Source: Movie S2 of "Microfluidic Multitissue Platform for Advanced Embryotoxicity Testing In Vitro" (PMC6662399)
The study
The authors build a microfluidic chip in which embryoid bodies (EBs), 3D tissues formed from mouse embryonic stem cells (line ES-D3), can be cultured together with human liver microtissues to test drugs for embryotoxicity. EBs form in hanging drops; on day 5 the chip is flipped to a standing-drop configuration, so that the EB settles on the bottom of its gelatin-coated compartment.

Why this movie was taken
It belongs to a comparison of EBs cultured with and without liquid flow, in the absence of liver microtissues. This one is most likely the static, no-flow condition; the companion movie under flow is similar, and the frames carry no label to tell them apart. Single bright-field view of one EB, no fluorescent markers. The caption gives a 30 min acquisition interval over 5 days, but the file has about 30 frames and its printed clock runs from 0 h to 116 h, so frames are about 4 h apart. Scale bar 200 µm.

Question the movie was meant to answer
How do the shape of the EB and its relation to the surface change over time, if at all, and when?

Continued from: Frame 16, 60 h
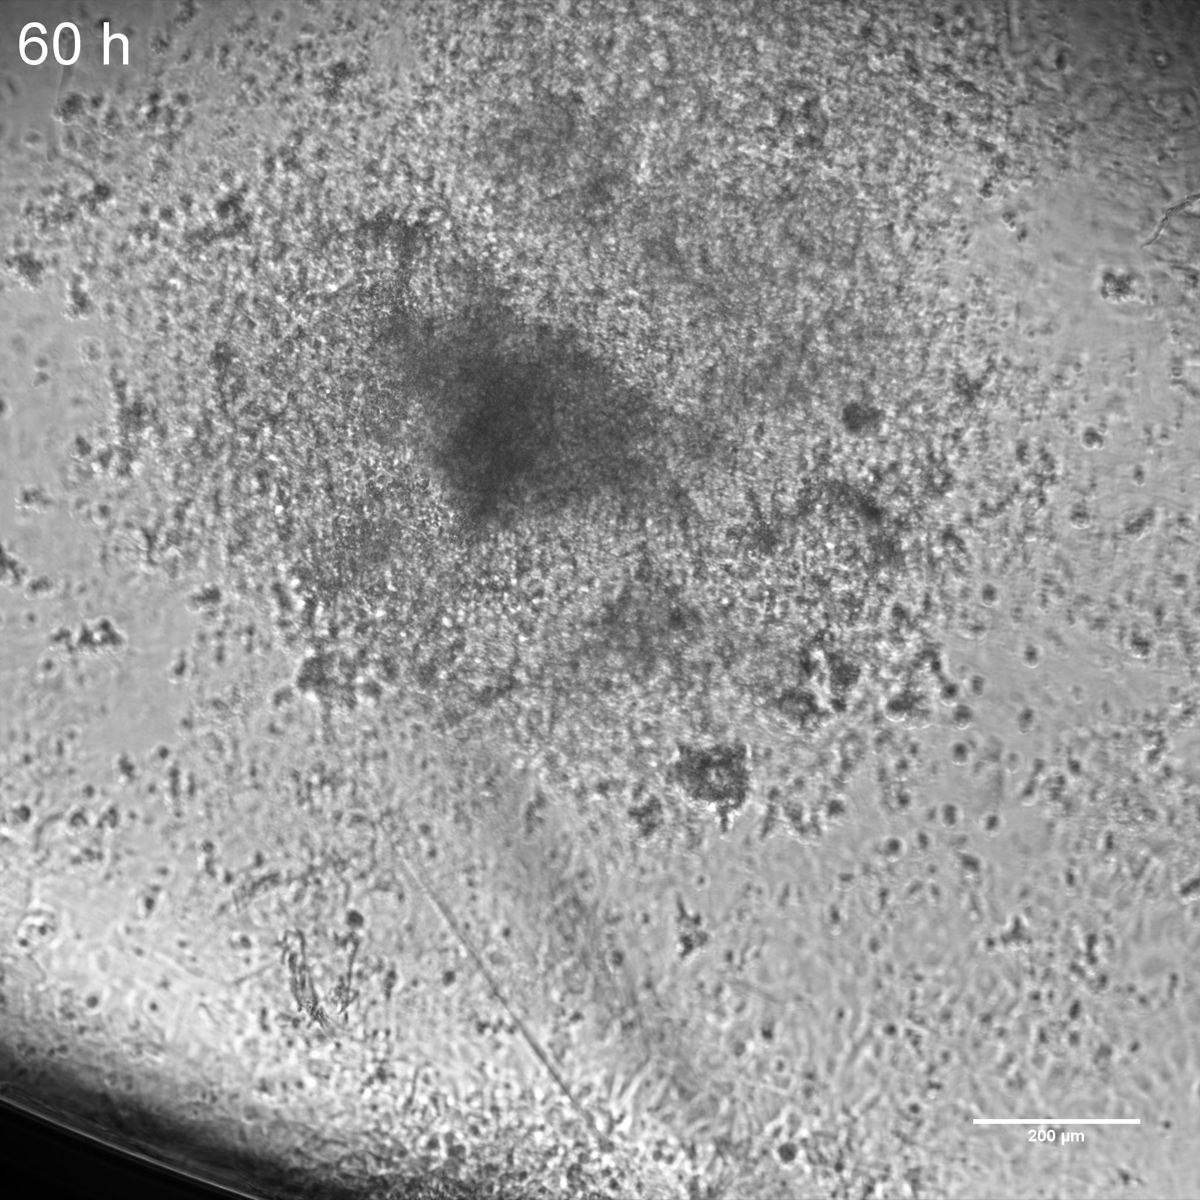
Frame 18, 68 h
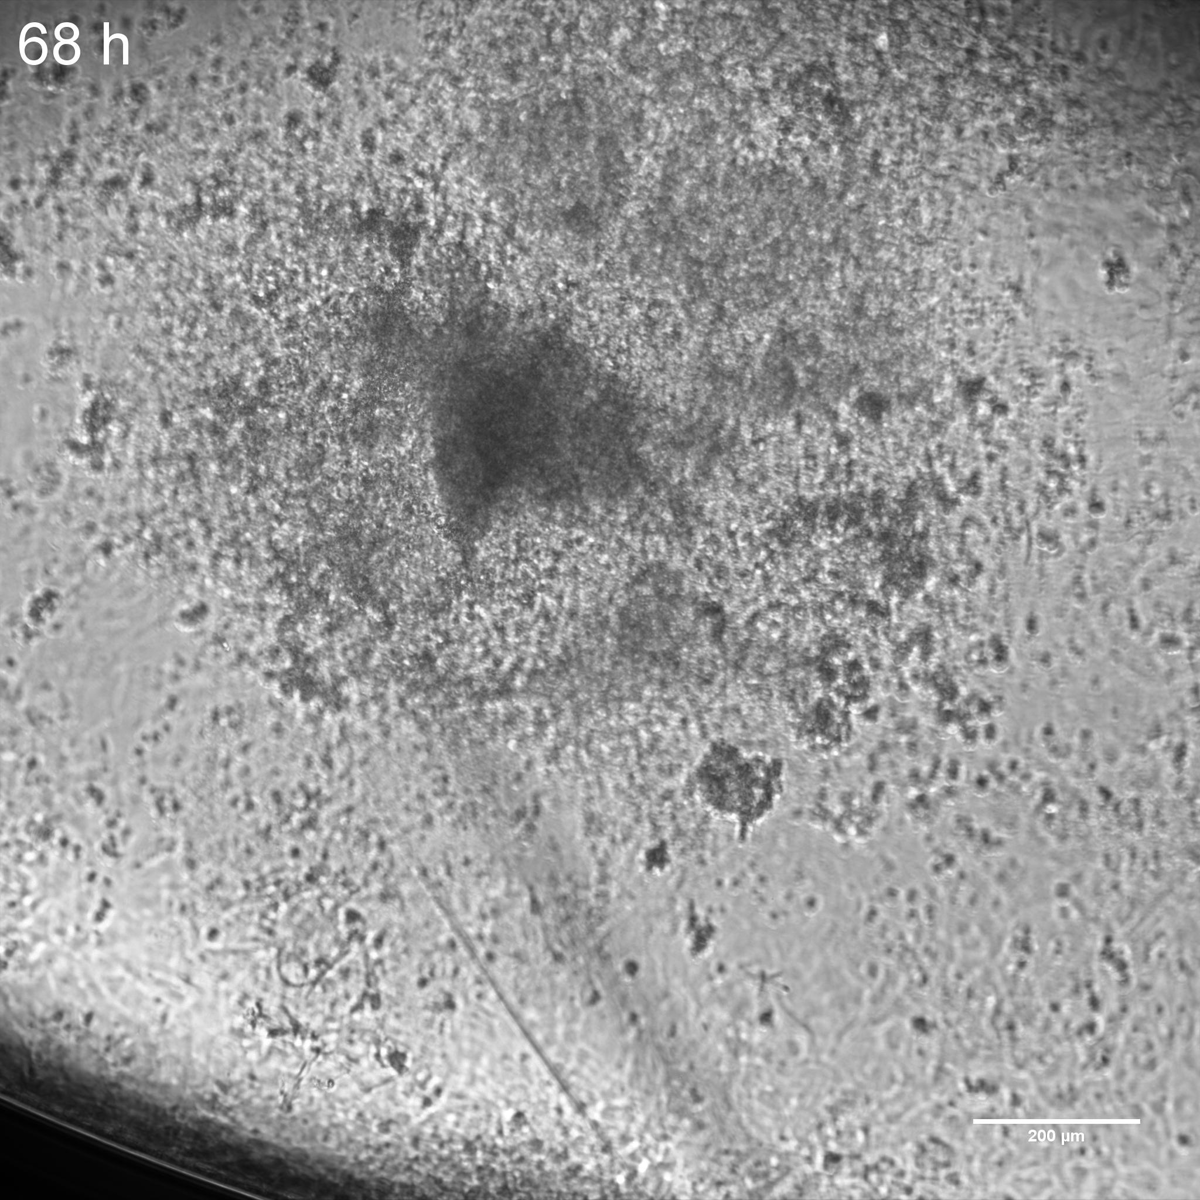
The outgrowth has slowed further but is still expanding, with tissue drifting outward on all sides at only about 1–3 µm/h, slower near the core than at the periphery. The compact rim cluster moves about 25–30 µm farther out, 3–4 µm/h, while one clump across the sheet travels about 55 µm and another near the field's edge barely moves. A slow general expansion with uneven local movement therefore fits better than one uniform front.

The core still loses thickness, now mainly at the corner away from the rim cluster, so the faster loss I inferred on the cluster's side at 60 h was not lasting. Neighbouring ring tissue darkens, fitting cells redistributing there, although proliferation could add to it. The core's straighter flank and tapered tip could reflect uneven tension.

The patch between core and rim cluster becomes rounder without growing much, suggesting cohesion or sorting more than proliferation. Dark clumps nearby become more conspicuous; whether they hold living or dying cells remains unresolved.

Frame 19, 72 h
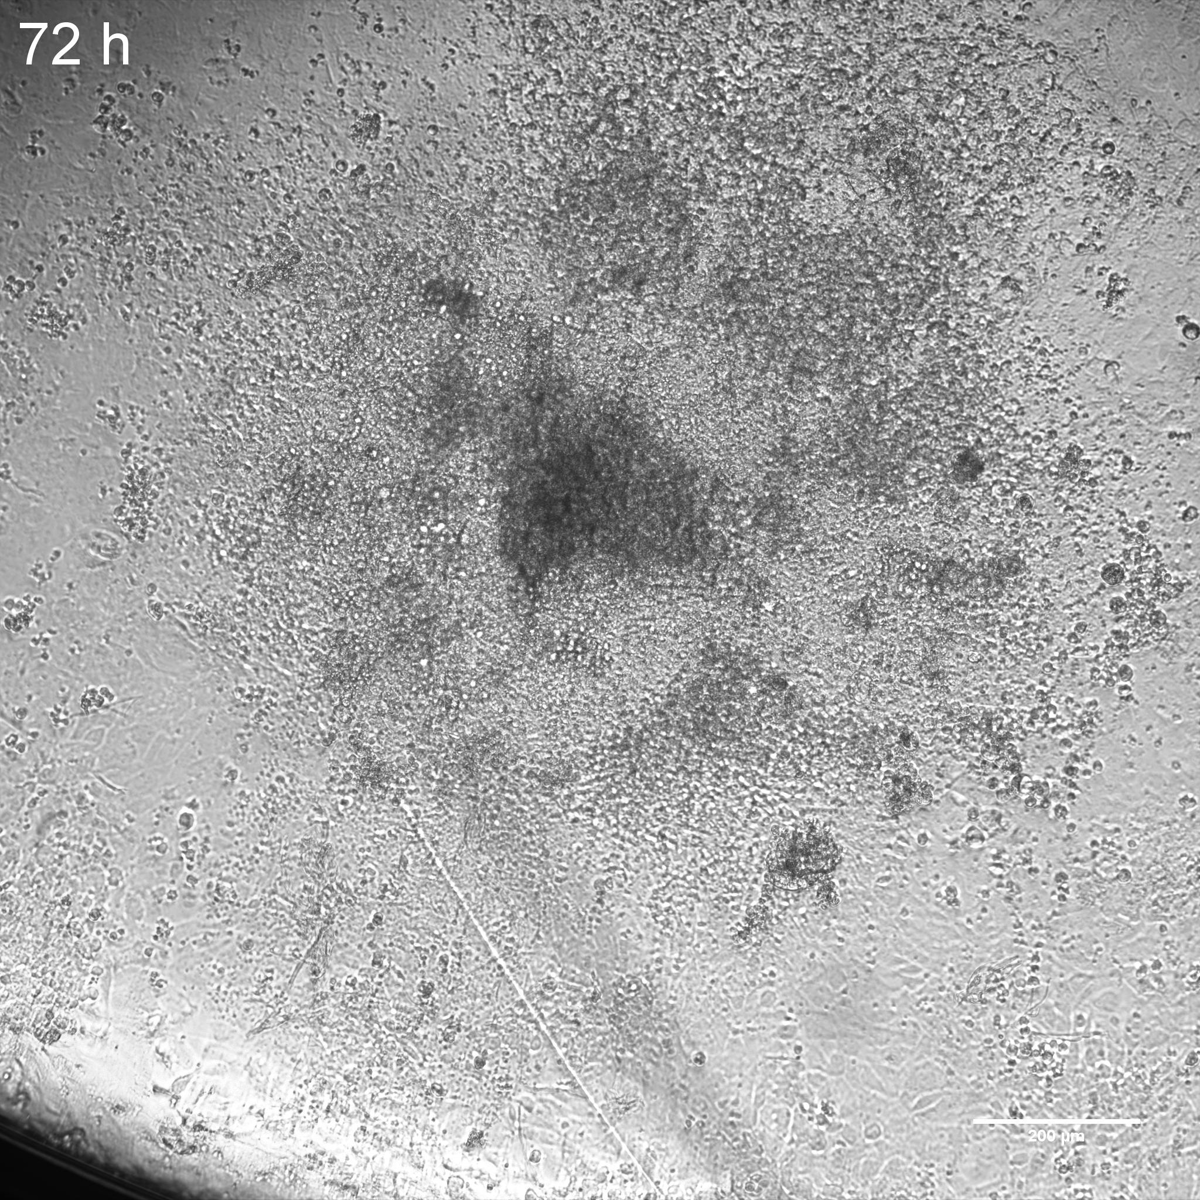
The outgrowth keeps creeping outward while its layout stays recognisable. The core, clumps and compartment wall shift together, the core by roughly 115 µm; most of that is a repositioned field, not migration. Measured against the core, the rim cluster still gains about 10–15 µm, continuing its 3–4 µm/h drift, and peripheral tissue moves out at least as far, although the simultaneous change of focus makes these small shifts uncertain. The core remains an uneven triangle about 260 µm wide.

Sharper focus near the floor now reveals the tissue's architecture. Flat, elongated cells line areas that had looked nearly bare, supporting a thin adherent sheet, while the granular ring resolves into densely packed, rounded cell-sized bodies. Many of the dark clumps are likewise bunches of rounded bodies, probably lying on the sheet; bright field alone cannot tell viable cells from dying ones.

The patch between core and rim cluster looks broader and less round, weakening the case at 68 h for continued compaction, although focus could contribute.

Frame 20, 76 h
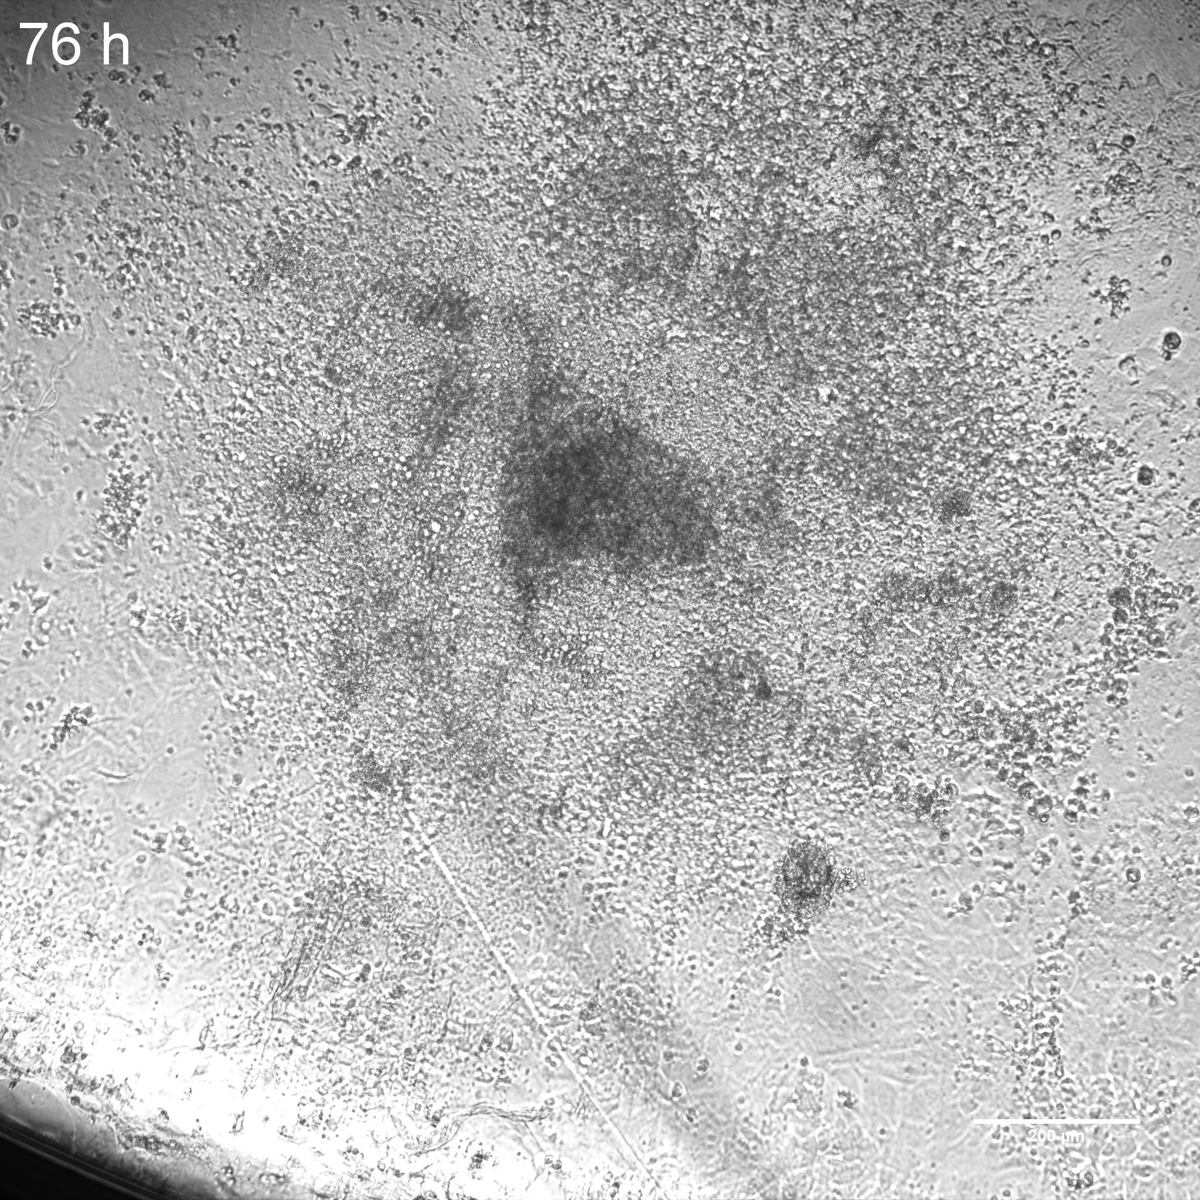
The outgrowth is filling in near the wall as well as spreading. Rounded, granular cells now occupy much of the thin sheet between the ring and the nearby wall, shrinking the clear area of flat cells, probably through continued export from the ring plus some proliferation; brighter light at the wall hides the outermost part. Within this zone, a few thin strands have become a broader bundle of parallel, elongated elements running roughly toward the wall. Spindle-shaped cells aligning under tension would fit, but thread-like objects have lain around this spot in changing arrangements since about 40 h, and similar loose threads lay on the bare floor at 0–12 h. The bundle may therefore be non-cellular fibres gathered by the moving sheet; bright field cannot decide.

The rim cluster rounds up into a compact oval about 80 µm across, of much the same size as before, while moving some 25 µm farther out. Cohesion can therefore shape one group while the surrounding sheet carries it.

The core keeps its size, but a thin dark ridge now extends more clearly beyond both ends of its straight flank, possibly tissue stretched or folded along a tension line.

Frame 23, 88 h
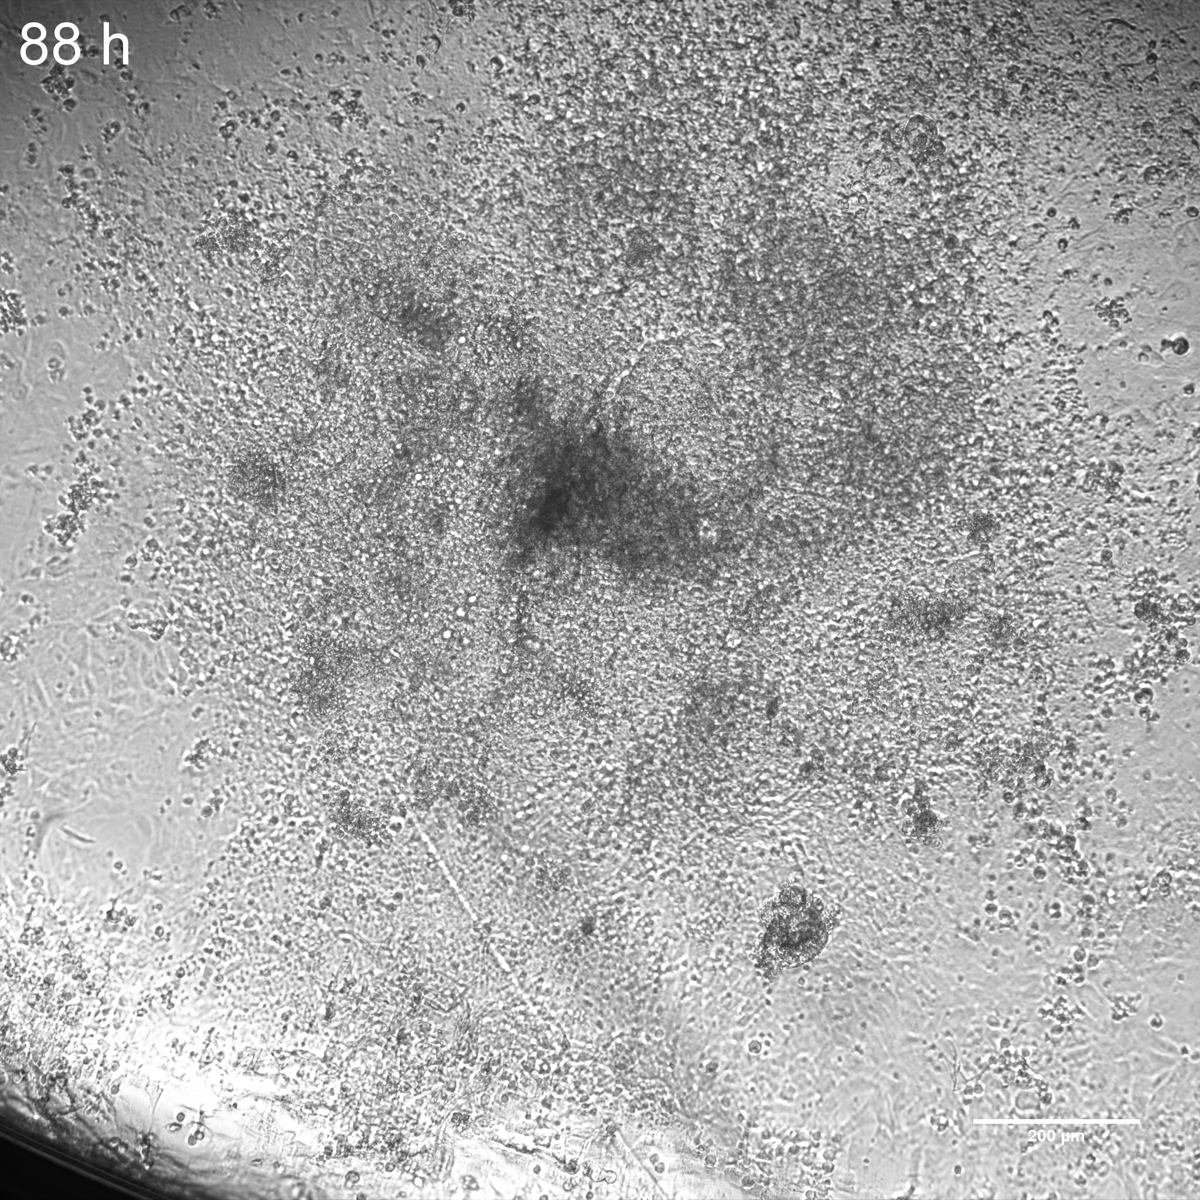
The outgrowth continues its slow radial expansion while its core thins. Clumps travel roughly 20–60 µm outward in 12 h, about 2–5 µm/h, faster early in the interval than late and farther on the rim cluster's side than on some others.

Granular cells advance over the floor toward the wall, covering most of the outer half of the scratch. The bundle of elongated elements seen at 76 h has already broken into scattered threads by 80 h and is then obscured, so it was not a lasting tension-aligned structure.

The core loses its straight flank and most of the ridge at one end, keeping one small dark peak while the rest fades into the ring. From 84 h a narrow refractile line runs some 100 µm outward from the core's edge, possibly a fold or a slit opening between tissue layers. Continued cell export, with shifting tension, would fit; death inside remains possible.

The rim cluster moves about 60 µm outward, mostly by 80 h. Its outline becomes knobbly with rounded lobes, but its overall size stays near 80–85 µm, so it is reshaping or picking up a few neighbours rather than clearly growing.

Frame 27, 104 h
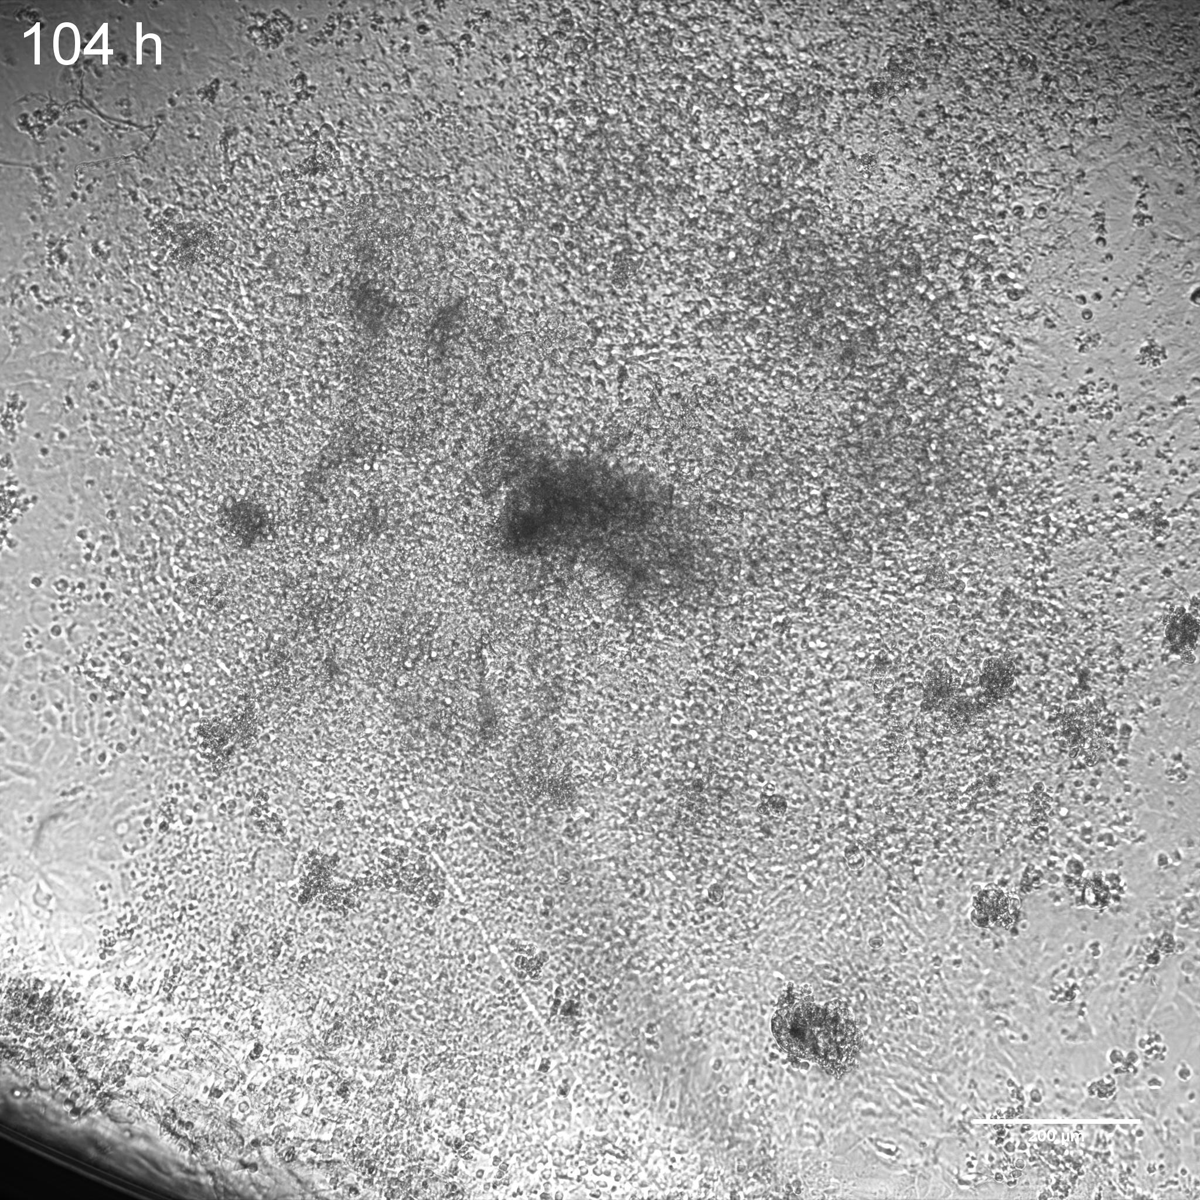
The outgrowth keeps flowing outward, and its surface clumps have sped up. The rim cluster travels about 125 µm in 16 h, with its largest step between 100 and 104 h, and a neighbouring clump covers about 140 µm. Others on several sides move roughly 55–90 µm, while the core barely shifts. Migration and growth in the underlying sheet probably carry them, although weakly attached clumps could also slide. Granular cells spread farther over the flat sheet away from the core.

The core loses the bulk around its peak, turning from a triangle into a bent bar about 260 µm long with one persistent dark end, and the refractile line beside it fades by 104 h. This fits continued flattening as cells leave.

Cohesion still works locally: one diffuse patch in the ring condenses into a dense clump. The rim cluster becomes a smooth oval by 96 h, then roughens and begins to enlarge, reaching nearly 120 µm along its long axis by 104 h, through proliferation, captured cells or flattening. It shows no clear cavity. Frames 4 h apart cannot show whether any cells beat.

